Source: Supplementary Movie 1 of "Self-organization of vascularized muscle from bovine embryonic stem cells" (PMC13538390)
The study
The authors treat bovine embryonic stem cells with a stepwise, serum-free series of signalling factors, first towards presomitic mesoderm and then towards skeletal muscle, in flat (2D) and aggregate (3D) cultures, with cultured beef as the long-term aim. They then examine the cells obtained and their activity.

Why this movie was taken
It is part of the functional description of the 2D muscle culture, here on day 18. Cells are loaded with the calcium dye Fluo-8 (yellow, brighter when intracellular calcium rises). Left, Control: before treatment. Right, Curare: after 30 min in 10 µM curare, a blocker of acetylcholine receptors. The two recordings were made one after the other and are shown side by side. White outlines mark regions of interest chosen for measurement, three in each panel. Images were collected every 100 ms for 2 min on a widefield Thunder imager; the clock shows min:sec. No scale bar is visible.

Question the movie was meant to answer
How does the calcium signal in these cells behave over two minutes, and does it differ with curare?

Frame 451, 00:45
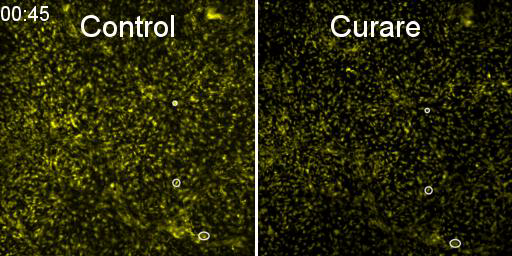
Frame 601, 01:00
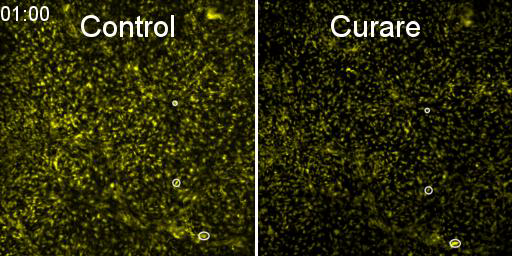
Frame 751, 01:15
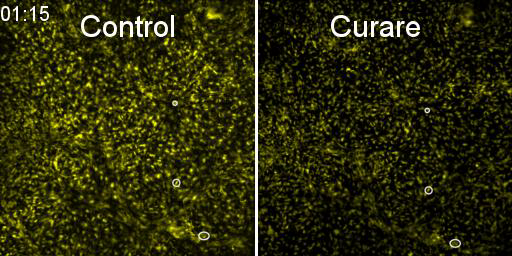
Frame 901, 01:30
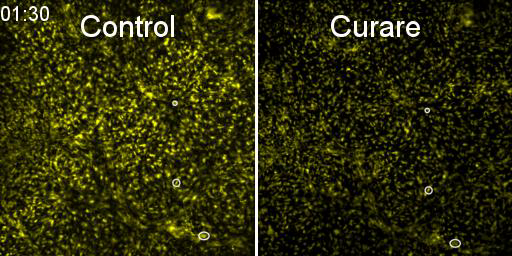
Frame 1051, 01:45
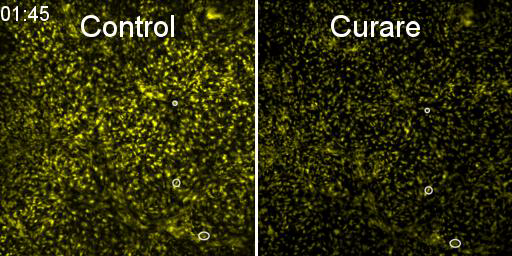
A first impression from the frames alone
Slow shared brightening advances across hundreds of cells and is not evident under curare. Brightening is conspicuous first in the left-centre near 58-62 s, then in the centre, and reaches the far upper side by about 82-89 s. Cell positions and sharpness barely change. A slow front would fit paracrine spread (ATP, for example), gap-junction coupling, or a gradual change in medium, ion or temperature conditions. It is much slower than the cell-to-cell calcium waves usually described, which argues for a diffusing or environmental cause. The curare recording shows no comparable rise, but it was made later in dye-depleted cells, so drug dependence is unproven. A tilting focal plane or a changing illumination profile could imitate a front.

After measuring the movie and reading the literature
Slow calcium-dye rise spreads unevenly through control culture
In the single untreated recording, 247 of 337 measured cells in the middle and right of the sheet slowly brightened with a calcium dye, the left part of that patch starting about 15-20 seconds before the right, while the same area recorded later in curare rose only slightly; neither the cause nor a drug effect can be told from one recording.

The decisive tests are missing: there is one control recording, no calcium-insensitive dye, no cell-free background, and no vehicle recording. The gaps between cells also brighten on the cells' schedule, though by only about a sixth as much. What follows is a description of one event.

The sheet is steady for about half a minute. Then 247 of 337 measured cells in the middle and right patch brighten by more than a quarter, reaching about one and a half times their start near 100 s; around half are falling again by the end. The left strip does not take part. Onset is ordered: 45-49 s on the left of the patch, 64 s on the right, and 110 of 125 right-hand responders start after the left median. Allowing for amplitude and baseline changes little. But position explains only 29% of the timing, neighbours share no leftover timing, and the lowest quarter of the field shows no order. Each cell takes about 32 s to rise. This is graded recruitment, not a crisp front.

An optical cause is unlikely but not closed. Cells do not move or sharpen, and they follow individual courses. Cell-to-cell variation exceeds what a simulated smooth gain gives, yet quiet regions also vary, so that contrast is smaller than it first looks. Calcium is an inference.

The first reader's observation stands; the argument for a diffusing or environmental cause is weaker. The advance is about 1.4 cell spacings per second, which with ordinary cell sizes lies within published wave speeds, and free diffusion from one source looks too slow. Both depend on an assumed scale. A shared change after handling and a relayed wave remain open; I lean slightly to the first.

The same cells rose by 12% in curare against 56% before (268 cells), without left-to-right order. This shows no drug effect, since curare always came second, once. Cells remain active in curare: one outlined region bursts, another climbs from 46 to 73.

The authors' peak rule does not count a one-sided slow rise. The passages read in text, supplements and review file do not mention spread; Fig. 2 could not be opened. Sharp borders between muscle cell types in Supplementary Fig. 9 might explain the spared strip; cells here are unidentified.

The nearest known case is an epithelial monolayer crossed by spontaneous activity in about three minutes. What remains new is the setting, seen once.

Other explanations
1. Illumination, focus tilt or other optical change, ~12%. For: gap light rises with the same timing. Against: individual peaks and falls, 9% of zone cells barely changing, constant cell profile, drift <=0.1 px, small absolute gap rise. 
2. Passive diffusion from one source, ~5%. The lag of 15-20 s spans 150-200 px, ~30-37 nearest-neighbour spacings (5.4 px). At an assumed 10-20 um per spacing this is 300-740 um, needing of order 100-450 s for ATP (D ~300 um2/s, established knowledge). A strong source with a low threshold would shorten this; scale is unknown. 
3. "Much slower than usual calcium waves": not supported. 7.8 px/s is ~1.4 spacings/s, ~15-30 um/s under the same assumption; astrocyte waves run 9-23 um/s, extraocular-muscle waves 25-50 um/s in a review. Only the rise of each cell is slow. 
4. Curare prevents it: cannot tell. One pair, curare always second after 30 min, no vehicle or repeat; a single event may simply not recur within 2 min. 
5. Light-induced calcium rise, ~10% (within the shared-drive share). For: begins 30-40 s into recording. Against: left strip and later curare recording have the same nominal light and little rise.

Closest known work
Nearest: PMC10750190 (opened): unstimulated NRK epithelial monolayer, a 338-cell field crossed in about 3 min by successive groups of active cells. Same: spontaneous, field-scale, partial participation. Differs: ratiometric dye, brief oscillations of 5-10 cells at a time. Left as new: only the setting (bovine stem-cell-derived muscle culture) and a sustained graded rise, seen once. 
PMC5640625 (opened): astrocyte waves 22.6 and 9.3 um/s; triggered, ~200 um range. 
PMC4980486 (opened): fly wing discs, spontaneous ex vivo waves 0.4 um/s, ~6 min elevation, gap-junction and IP3R dependent; much slower. 
PMC6299091 (opened): chick feather mesenchyme, synchronised slow oscillations, zone expanding 1.7 um/min. 
PMC12153901 (review, opened): cites slow spontaneous waves in extraocular muscle, 25-50 um/s; original not opened. 
PMC10996461 (opened): preprint of the source. PMC13538390 (opened): source. 
Ten title/abstract searches found none in bovine or stem-cell-derived muscle.

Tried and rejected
Drift, defocus, saturation, frozen frames, smooth-gain simulation: none explains the rise. Radial front: best correlation 0.42, no clear gain over a plane. Onset order as a by-product of amplitude: rejected, partial rho 0.49. Order across the entire field: rejected for the lowest quarter. Cell-to-cell relay visible as neighbour correlation: not found. Wave already past in the left strip before recording: no support, control/curare brightness there stays 1.4-1.6 throughout. Clean background control: not available, gaps share the schedule. A check failed with a syntax error and was rerun as a check. Pixel size not obtained.

